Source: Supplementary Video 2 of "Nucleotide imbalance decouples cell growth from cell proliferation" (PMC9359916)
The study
The authors add single nucleobases or nucleosides to cultured human cells, which salvage them into nucleotides, and test how changed proportions of the different nucleotides affect growth, the cell cycle and division.

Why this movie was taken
It is one of three example movies following the cell cycle in live cells. A549 cells (human lung cancer line) stably express mVenus-Gem1 (shown green), a truncated geminin whose degradation depends on the cell cycle: nuclei are fluorescent from the G1/S transition until mitosis and dark in G1. Cells received 200 µM guanine; the example is of cells that were in G1 when it was added. Videos 1 and 3 show untreated cells and guanine-treated cells that were in S/G2 at addition. Single panel, IncuCyte, 10× objective, green over a grey transmitted-light image (probably phase contrast; not stated). One image every 45 min, starting at guanine addition; the printed clock runs from 2d 3h to 5d 3h (72 h), so its zero is not the addition. No scale bar.

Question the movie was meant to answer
After guanine is added to cells in G1, does the reporter signal change, when and for how long, and what becomes of the cells?

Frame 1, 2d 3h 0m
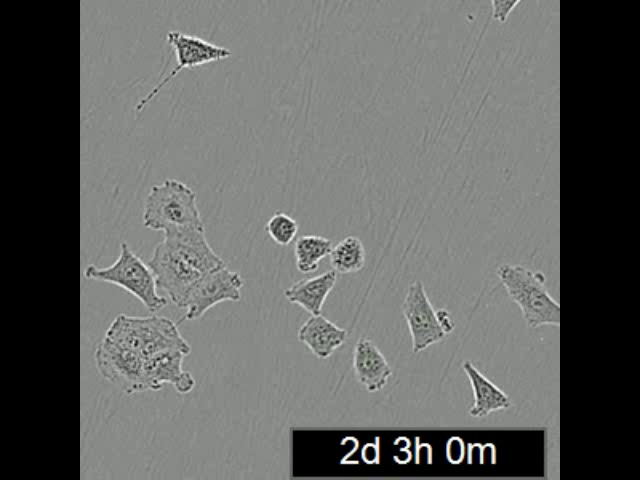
These are A549 lung cancer cells, each running its own unsynchronised cell cycle and reporting its phase through mVenus-Gem1. In G1, the ubiquitin ligase APC/C with Cdh1 marks geminin for destruction, so nuclei stay dark. Once that ligase is switched off around G1/S, the reporter accumulates through S and G2, until APC/C destroys it again in mitosis. The signal therefore reports APC/C activity, and does not measure DNA synthesis directly.

Guanine has just been added. Cells are known to salvage it with HPRT, joining it to PRPP to make GMP, then GTP and, through ribonucleotide reductase, dGTP. Because these products also feed back on purine synthesis and on the reductase, an excess could unbalance the other nucleotides just when replication needs all four dNTPs. The test is whether G1 cells still enter S phase, and whether they then finish it and divide.

Most nuclei are dark, as expected for G1, though a very weak or newly started signal could be missed. Two neighbouring spread cells show faint nuclear mVenus, so they have probably just passed G1/S. The culture is sparse, with flat islands and single cells, leaving room to grow. A few compact, rounded cells could be recently divided or loosely attached; one frame cannot tell.

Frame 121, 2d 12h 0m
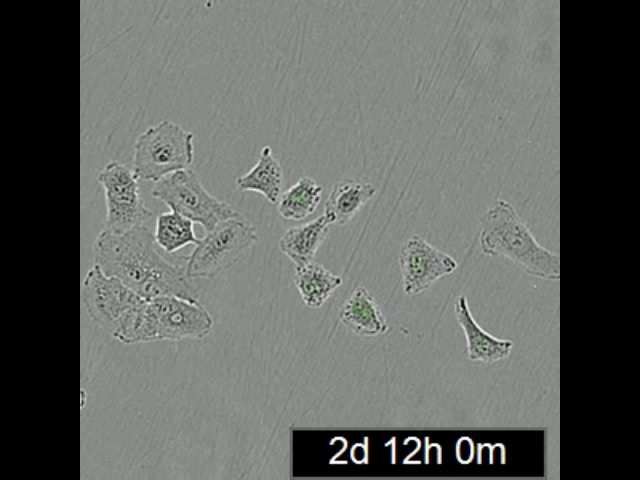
G1 cells are still crossing into S phase after guanine is added. Besides the two faintly positive cells seen at the start, the neighbour beside them gains nuclear mVenus within the first few hours, the slender cell by about 2d 7h 30m, and one cell of the upper cluster by 2d 12h. The staggered onset fits unsynchronised cells reaching G1/S one by one, probably as CDK2 activity and Emi1 shut off APC/C-Cdh1. Excess guanine therefore does not block that switch in these cells.

The early-positive cells brighten and hold their signal for 9 h without dividing. In the untreated movie of this study, nuclei stay positive for about 7-12 h before mitosis, so this is not yet evidence of arrest.

Mitosis also continues. A dark, spread cell beside the island has become two round, touching daughters by 2d 5h 15m, and they flatten as a joined pair. It was probably already in G2 when guanine arrived, yet it showed no mVenus, so some cells express too little reporter and darkness is not secure evidence of G1. At 2d 12h a dark island cell rounds up, probably for mitosis too. The compact cells of the upper cluster have since spread, so they were viable and attached.

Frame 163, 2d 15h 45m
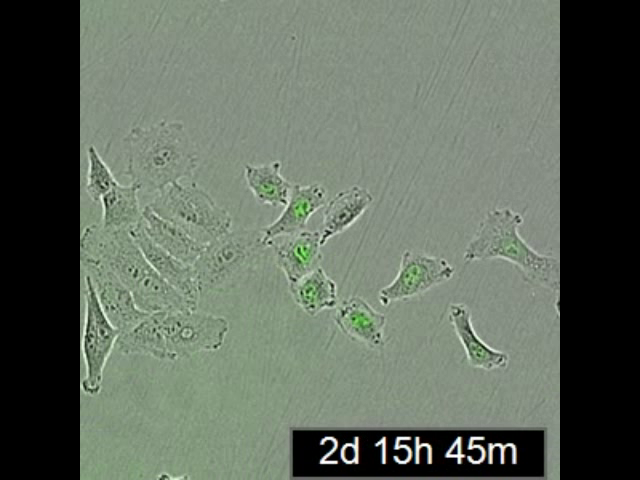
More G1 cells switch off APC/C-Cdh1 and probably enter S phase, now up to about 12 h after guanine was added. The uppermost cell of the central cluster and the cell in its middle gain clear nuclear mVenus from about 2d 13h 30m, and the large spread cell on the far side follows faintly. Their onset precedes the field-wide haze at 2d 15h 45m, which makes final brightness unreliable. One cluster cell stays nearly dark. None of the positive cells divides; one briefly compacts, then flattens with its mVenus intact, so it did not complete mitosis.

The rounded dark cell in the island does divide: two slender daughters occupy its place by 2d 12h 45m and then flatten side by side. This is the second dark cell in this part of the field to divide since guanine was added, and neither showed mVenus beforehand. Geminin loss at anaphase could hide the signal only in the last frame, so these cells probably express too little reporter. Both were probably past S phase at addition, or nearly so, which would let them finish a cycle the G1 cells still have ahead of them.

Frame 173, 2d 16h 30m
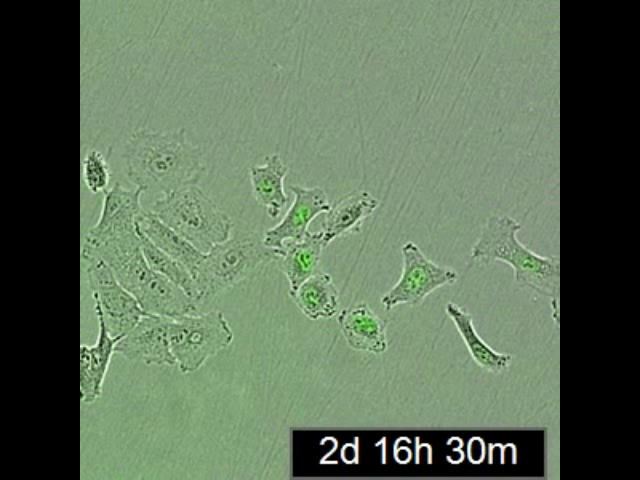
The cells outside the island stay in the state where APC/C-Cdh1 is off. Every mVenus-positive nucleus keeps its signal, none divides, and the nearly dark cluster cell does not switch on. They have probably remained in S or G2, but 45 min is too short to separate normal progress from slowed replication. The large spread cell on the far side looks more distinctly positive, but the field-wide haze has increased, so small brightness changes cannot be trusted in either direction, including the apparent weakening in the slender cell.

The main change is at the island's edge, where a pointed, spread cell pulls in to a compact, granular oval within one frame. It is one of the two daughters born there at 2d 5h 15m, only about 11 h ago, so a second mitosis would be implausibly early, and it shows no clear mVenus. Loss of adhesion, retraction during migration or early death are more likely; renewed spreading would argue against death.

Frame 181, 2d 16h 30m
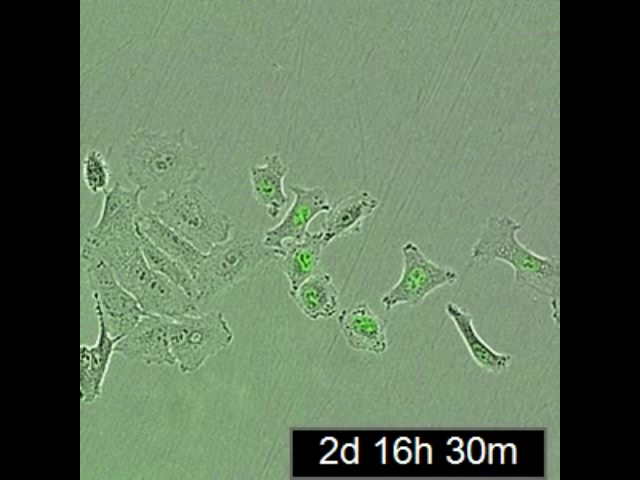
No biological time has passed: the clock still reads 2d 16h 30m and the cells are the same, so this adds no evidence about how long S/G2 lasts or what became of the compact cell at the island's edge.

The repeated view does help place the mVenus-positive cells in the cycle. In the best-resolved ones, the reporter stays inside a bounded nucleus with dark gaps that are probably nucleoli. Nucleoli disassemble and the nuclear envelope breaks down on entry into mitosis, so these flattened cells are in interphase, with APC/C-Cdh1 off, and not held in mitosis 13.5 h after guanine was added. Whether they are replicating normally, replicating slowly or already in G2 cannot be read from geminin, which is stable throughout these phases.

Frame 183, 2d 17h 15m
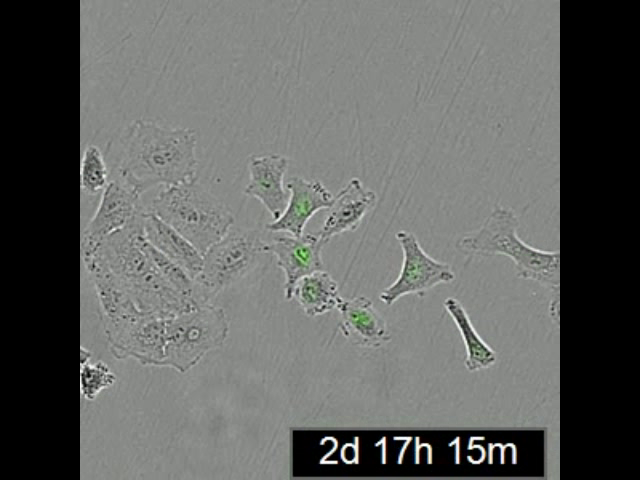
The mVenus-positive cells remain in interphase with APC/C-Cdh1 off, 14 h 15 min after guanine was added. Signal persists in the flattened cluster cells, the triangular cell and the slender cell, and none divides. Their dimming coincides with the field-wide haze clearing, so it is not evidence of geminin destruction. The far-side spread cell falls furthest, to a trace in a nucleus that stays flat and undivided; its reporter is probably close to the lowest level the display shows, so its entry into S phase is likely but not secure.

At the island's lower margin, the dark, stretched cell lets go of its neighbours and pulls its long processes into a ragged, granular body, probably by actomyosin contraction after adhesions released. Migration or early death could explain this. The neighbouring island cells extend thin lamellae toward the vacated edge, so they remain motile. The compact cell at the upper edge becomes more pointed without producing two daughters, which favours retraction.

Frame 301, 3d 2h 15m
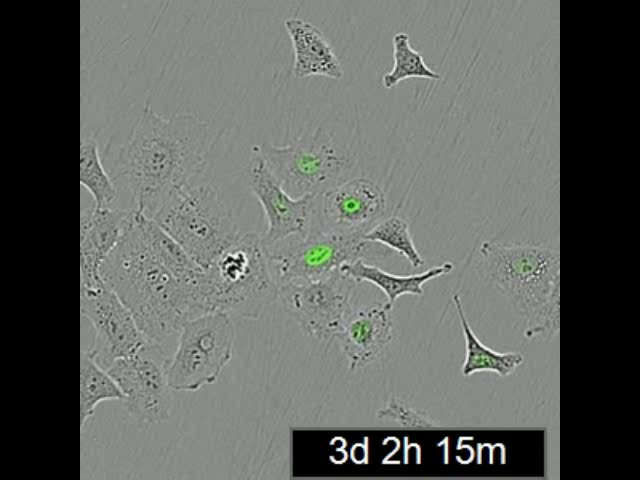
Guanine-treated cells now take different courses. The triangular cell completes a cycle: it rounds with mVenus still present 16.5 h after guanine was added, and 45 min later two dark daughters occupy its place. They spread and migrate, as expected once APC/C has destroyed geminin and they are in G1. Guanine therefore does not impose an absolute block to mitosis, although this cell was already faintly positive at addition and took longer than the 7-12 h seen in untreated cells.

Its neighbours do not divide. The central cluster cell's mVenus roughly doubles in a large, flat nucleus, consistent with prolonged S/G2. The nearly dark cluster cell switches on from about 2d 18h 45m, so it was delayed, not permanently arrested. The far-side cell keeps a faint, slowly rising signal, favouring S-phase entry.

The lower cluster cell loses nearly all its mVenus between about 2d 22h and 3d 2h 15m without visible division, while its neighbours stay bright. Premature APC/C-Cdh1 activation in G2, perhaps through p53 and p21 after replication stress, is possible; loss of focus is an alternative.

One of the two slender island daughters born at 2d 12h 45m probably dies: at 2d 19h 30m a beaded clump has replaced it, while its sister remains. The retracted cells at the island's edge spread again, arguing against early death there.

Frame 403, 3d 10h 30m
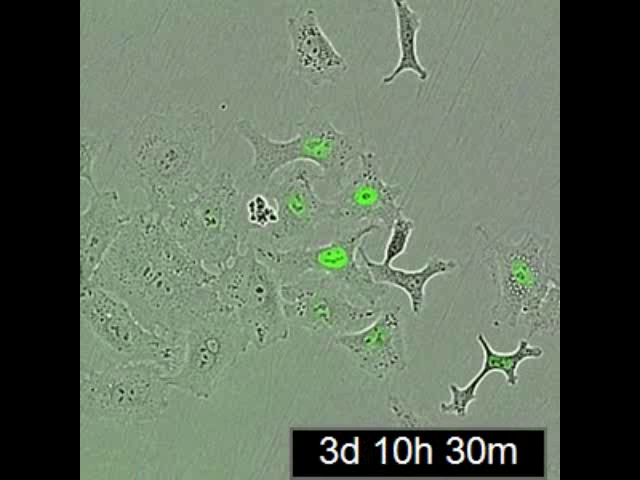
The cluster cells that entered S phase after guanine was added are probably stuck in a prolonged S/G2. None visibly divides in these 8 h. The central cell has been mVenus-positive for about 21 h and the slender cell for about 27 h, against about 7-12 h from onset to mitosis in the untreated movie of this study. Their nuclei keep nucleolar gaps, so the delay lies before mitosis. One explanation is that excess GTP and dGTP unbalance the dNTPs through ribonucleotide reductase, slowing forks while ATR-Chk1 restrains CDK1. Geminin alone cannot separate slow replication from G2 arrest.

The far-side cell's signal strengthens before the haze peaks, supporting S-phase entry. The lower cluster cell, dark for about 6 h, regains weak mVenus by 3d 9h. The lowest cluster cell beside it dims to about half and recovers over the same hours, so focus or a shared reporter fluctuation could explain the dip; a brief return of APC/C-Cdh1 activity followed by re-entry into S phase remains possible.

The two dark cells beside the cluster, probably the daughters, stay motile and in G1. The beaded clump, probably a dead cell's remains, shifts off a flat, intact island cell.

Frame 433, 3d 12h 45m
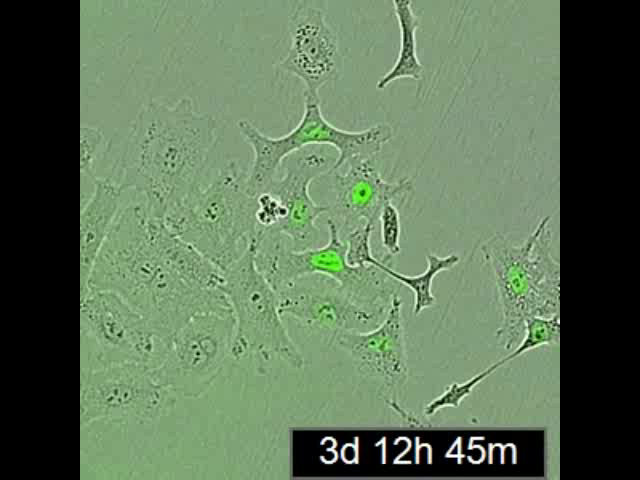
The guanine-treated cells keep moving while their cell cycle makes no visible progress. No mVenus-positive cell rounds or divides, and the clearest nuclei still have nucleolar gaps, so APC/C-Cdh1 remains off in interphase. The central cell has now been positive for about 23 h and the slender cell for about 29 h, which strengthens the case for a long S/G2 delay.

The delay does not stop their cytoskeletons or adhesions from working. The slender cell's nucleus travels toward the far-side cell, leaving a long tail still attached behind it. The uppermost cluster cell grows a process toward its granular neighbour. Such movement argues against general toxicity or energy failure, and fits a specific problem in replication or its checkpoint, though it does not prove one.

The probable daughters separate and stay dark about 16.5 h after division, consistent with continued G1; one spreads a lamella against the central cell. In the untreated movie of this study, tracked daughters switch on mVenus about 13-25 h after birth, so this G1 is not yet prolonged.

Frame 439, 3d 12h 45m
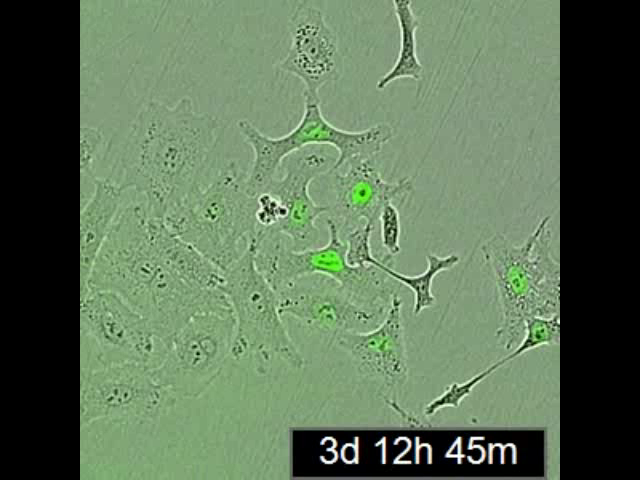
No biological time has passed: the clock still reads 3d 12h 45m and no cell has moved, divided or changed its mVenus. The frame therefore adds nothing to the estimated length of the delay.

As a snapshot 33 h 45 min after guanine was added, it shows how the population has shifted. About eight cells in and around the cluster now hold nuclear mVenus, against two faint ones at the start, while the only clear division of an mVenus-positive cell so far is the triangular cell's. Cells have thus switched off APC/C-Cdh1 faster than they have left through mitosis, as expected if the bottleneck lies in S or G2 and not at G1/S. Unsynchronised growth could produce part of this build-up, because the movie was chosen to begin with G1 cells. The dark island cells cannot be counted as G1 with confidence, since some may express too little reporter.

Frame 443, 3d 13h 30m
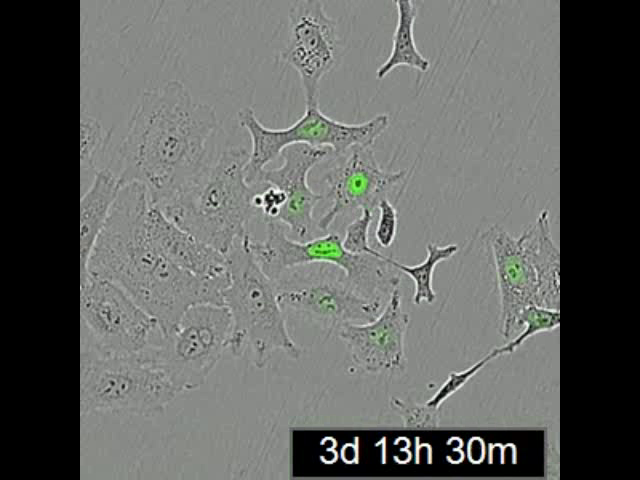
The guanine-treated cells stay in interphase with APC/C-Cdh1 off, now 34.5 h after guanine was added. All eight or so mVenus-positive nuclei keep their signal after the field-wide haze clears, so that count was not inflated by background. The far-side spread cell, whose signal sank almost to nothing when the first haze cleared, now stays clearly positive, making its S-phase entry more secure. The weaker nuclei dim together as the haze lifts, which does not indicate geminin destruction.

The central cell and its upper neighbour remain far brighter than the rest. Long accumulation in S/G2 may contribute, but reporter expression also differs between cells. The central cell's nucleus flattens as it withdraws its upward process and becomes more elongated, probably reflecting cytoskeletal tension; its persistent nucleolar gaps argue against mitotic entry.

The lowest cluster cell pulls in its trailing edge, and a cell near the slender cell's tail spreads a thin lamella. Adhesion and motility therefore continue while division does not.

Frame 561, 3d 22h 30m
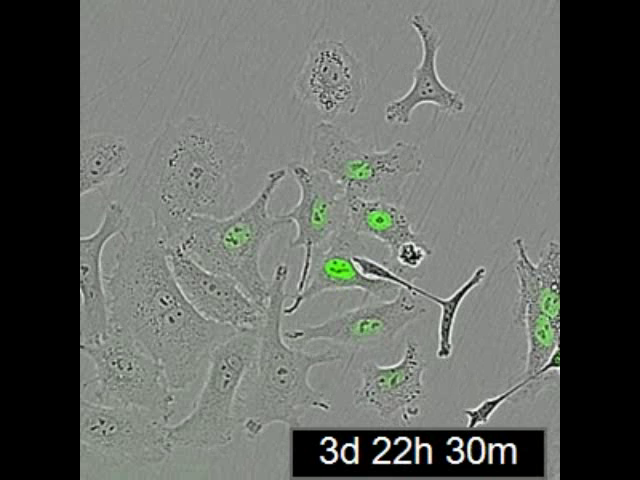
The guanine-treated population still builds up in the APC/C-Cdh1-off state. One island cell gains clear nuclear mVenus by about 3d 15h and brightens steadily, so it probably entered S phase within some 36 h of guanine addition; a hint of nuclear signal while the haze was up suggests that entry was a few hours earlier and hidden below the display's floor. That cell does carry a working reporter, so its earlier darkness was probably real G1. At the far side, a second positive nucleus comes into view, probably a neighbour's.

No positive cell rounds or divides. The central cell has been positive for about 33 h with nucleolar gaps intact, strengthening the case for a long interphase delay.

One small dark cell, probably a daughter of the earlier division, dies. It crumples against the central cell by 3d 17h 15m, becomes a beaded clump by 3d 19h 30m and later condenses, which resembles apoptosis. Damage inherited from a stressed S phase is possible, but one unlabelled death cannot show it. The forked cell, probably its sister, survives, dark and motile.

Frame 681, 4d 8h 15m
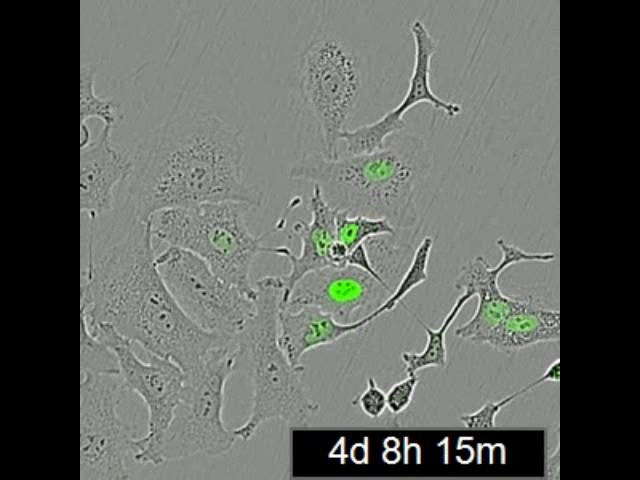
One delayed cell does get through mitosis, so the guanine block is leaky. The lowest cluster cell is flat and mVenus-positive at 4d 6h 45m, rounds up with mVenus spread through its body and a bar-like, metaphase-like structure across it at 4d 7h 30m, and is two small, compact, dark cells by 4d 8h 15m. Loss of the signal within 45 min fits APC/C destroying geminin at anaphase. This cell was one of the two already faintly positive when guanine was added, so it held APC/C-Cdh1 off for about 52 h, against about 7-12 h in the untreated movie of this study. Recovering dNTP balance may have let it finish at last.

The others do not divide. The lower cluster cell, which had dimmed on day 3, stays positive and stretches into a long, motile shape. The central cell has now been positive for about 43 h, its nucleoli intact.

The forked cell, probably a daughter of the first division, gains faint nuclear mVenus from about 4d 6h 45m, suggesting S-phase entry after some 34 h in G1, longer than the roughly 13-25 h seen in untreated daughters.

The two far-side nuclei travel together with no visible boundary, so a binucleate cell is possible.

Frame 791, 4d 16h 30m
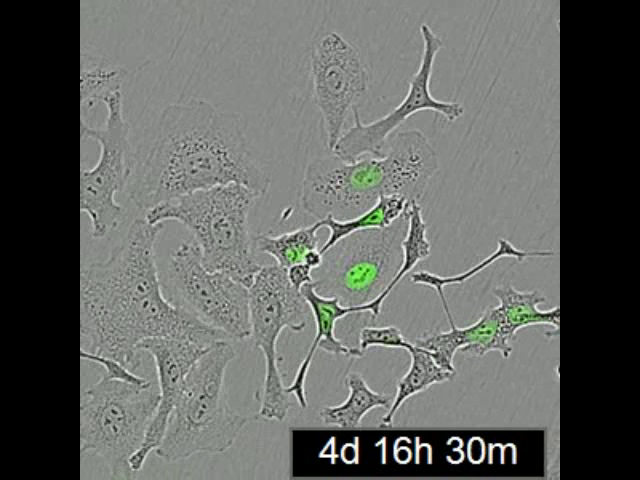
The island cell that switched on mVenus around 3d 15h now loses it without dividing. Its signal falls steadily from about 4d 8h, is roughly halved by 4d 11h and is almost gone by 4d 15h, while the cell stays flat, single and apparently mononucleate. Because neighbouring nuclei stay positive, general dimming is unlikely. One explanation is that APC/C-Cdh1 switched back on in G2, perhaps through p53-p21 after replication stress, so the cell left the cycle or skipped mitosis with replicated DNA. Lower reporter synthesis is possible, and DNA content was not measured.

The central cell, undivided after about 51 h positive and with its nucleoli intact, begins to lose mVenus too: its signal holds until about 4d 15h, then drops by about a third by 4d 16h 30m while other nuclei hold theirs.

The two new daughters spread within 45 min, then migrate and stay dark, as expected for viable G1 cells. The forked cell keeps a weak nuclear signal with nucleolar gaps, supporting its S-phase entry. The far-side nuclei move apart with cytoplasm narrowing between them, which favours two cells over one binucleate cell. The slender cell, mVenus-positive for about two days, vanishes at the field's edge by 4d 11h 15m, where a beaded clump appears, so it probably died, although it may have left the view.

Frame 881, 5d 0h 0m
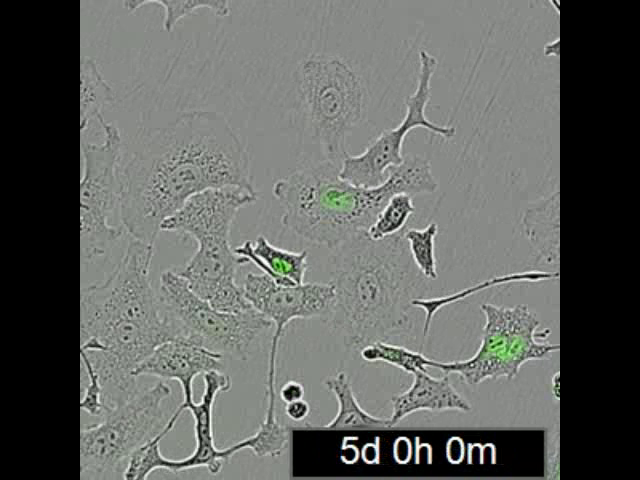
Long-delayed cells leave S/G2 by different routes. The central cell, mVenus-positive for about 52 h, loses most of its signal between 4d 17h 15m and 4d 18h 45m and is dark by 4d 19h 30m, yet stays flat with one nucleus and intact nucleoli. From its first decline the loss takes about 4.5 h, whereas the cells that divide here lose theirs within 45-90 min. In other cells, geminin disappears within about 30 min at mitosis but takes over 4 h when p53-p21 collapses G2 into a G1-like state (PMC12316910). The pace therefore supports exit from G2 without mitosis, which often leads to senescence (PMC5418196), though neither p21 nor DNA content is measured here.

The elongated cell beside it, positive for about 37 h since its dip, instead rounds with mVenus spread through its body at 4d 21h 45m, as expected after nuclear envelope breakdown. By 5d 0h, 69 h after guanine, two small, dark, equal-sized bodies lie there, probably daughters, although fragments of a dying cell are possible until they spread.

The cell above the central one, positive for about 50 h, contracts and loses its mVenus by 4d 22h 30m without dividing; exit from G2 or a failing cell could explain this. The dark body beside it had detached earlier from the elongated cell's long process, so it is not a sister. The far-side nuclei again share one cell body, favouring binucleation.

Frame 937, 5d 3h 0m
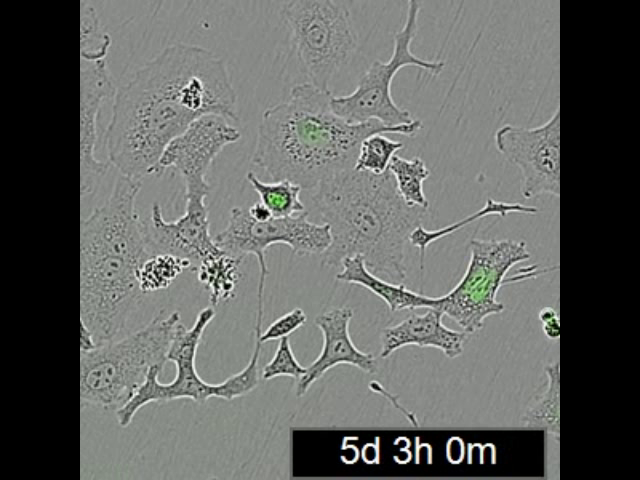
The daughters of the late division are viable: the two small bodies flatten into a slender and a triangular cell by 5d 1h 30m. Both stay dark, as expected in G1 after APC/C destroys geminin, so cell fragments can be ruled out.

Other cells die. A flat island cell with faint mVenus at 5d 0h is replaced by a blebbed clump by 5d 0h 45m. Its neighbour, still spread at 5d 1h 30m, shrivels by 5d 2h 15m and is beaded by 5d 3h. This resembles apoptosis, but the cause is unknown. Another clump, over the large island cell, probably drifted in.

The small contracted cell and the far-side cell remain mVenus-positive, in interphase and undivided. The uppermost positive cell loses about half its signal between 5d 0h 45m and 5d 2h 15m while staying flat, and its contracted neighbour keeps its own; this could be the start of another exit, but the movie ends too soon to tell.

After 72 h, cells treated in or near G1 have mostly entered S phase, then stalled in S/G2 for a day or more. A few divided, two or three probably lost geminin without mitosis, and some died. This fits nucleotide imbalance impeding replication, though dNTPs and DNA synthesis were not measured.

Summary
A549 cells pass G1/S by shutting off APC/C-Cdh1, which lets mVenus-Gem1 accumulate until APC/C destroys it, normally at mitosis. At guanine addition (2d 3h) most nuclei are dark and two are faintly positive. Cells then switch the reporter on one by one, several by 2d 13h 30m and an island cell clearly only by 3d 15h. Two dark cells, probably in G2 with little reporter, divide early (2d 5h 15m and 2d 12h 45m), and one of the two initially positive cells divides by 2d 20h 15m. Most other positive cells stay in interphase for a day or more, flat and motile with nucleoli intact. Untreated cells in the companion movie need only about 7-12 h from reporter onset to mitosis.

Their fates then diverge. Two delayed cells divide: the other initially positive one after about 52 h (4d 8h 15m), and one by 5d 0h; their dark daughters spread. The island cell (about 4d 8h-15h) and the central cell (about 4d 15h-19h 30m, after about 52 h positive) lose mVenus over hours with no visible division. A third does so while contracting (by 4d 22h 30m). At least three cells die. A probable explanation is that salvaged guanine raises GTP and dGTP, unbalances the dNTPs and slows replication; dGTP build-up is known to inhibit DNA synthesis in an inherited purine disorder (PMC12864346). Neither nucleotides nor DNA synthesis was measured.

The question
The reporter does change: G1 cells switch mVenus on within about 4-12 h, with later stragglers (compare 2d 3h with 2d 16h 30m), so G1/S entry is not blocked. The signal then persists, often for 24-52 h and beyond, while most cells neither round nor divide (3d 12h 45m, 3d 22h 30m). By 5d 3h most nuclei are dark again, after a few divisions, probable exits without mitosis and some deaths; a few remain positive. Against the untreated movie this is a long, leaky S/G2 delay. In the other guanine movie, cells already in S/G2 divide within about 12 h, and their daughters then hold mVenus for more than a day, so the delay falls mainly on S phases begun under guanine. A G1 delay is less clear: untreated daughters switch on after about 13-25 h, and only one daughter here, at about 34 h, is later. Geminin cannot separate slow S phase from G2 arrest, and these are only example fields.

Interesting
1. *Two or three cells probably lose geminin without mitosis.* The central cell takes about 4.5 h, where dividing cells here take 45-90 min. In other cells, loss over more than 4 h marks p53-p21-driven collapse of G2 into a G1-like state (PMC12316910). I am moderately sure for the central cell, less for the island cell, and least for the contracting one. Tests: a Cdk2 or Cdt1 sensor, DNA content, p21 staining and p21 knockout.

2. *Cells enlarge while division stalls.* The central cell's nucleus covers nearly twice the area at 4d 12h that it did at 2d 21h, and the uppermost positive cell has granules around its nucleus at 5d 3h. Growth may continue without division, or senescence may be starting. The spreading is clear, but flattening alone could explain it. Tests: cell volume or dry mass, and senescence-associated β-galactosidase.

3. *Fates differ between cells that start alike, and probably between sisters.* Of the two cells faintly positive at addition, one divides after about 17 h and the other after about 52 h; in two sister pairs, one probable daughter dies while the other survives. HPRT activity, exact position in the cycle or inherited damage could explain this. The divergence is clear, its cause a guess. Tests: lineage tracking with a 53BP1 reporter, HPRT levels, and guanine washout or dNTP rescue.

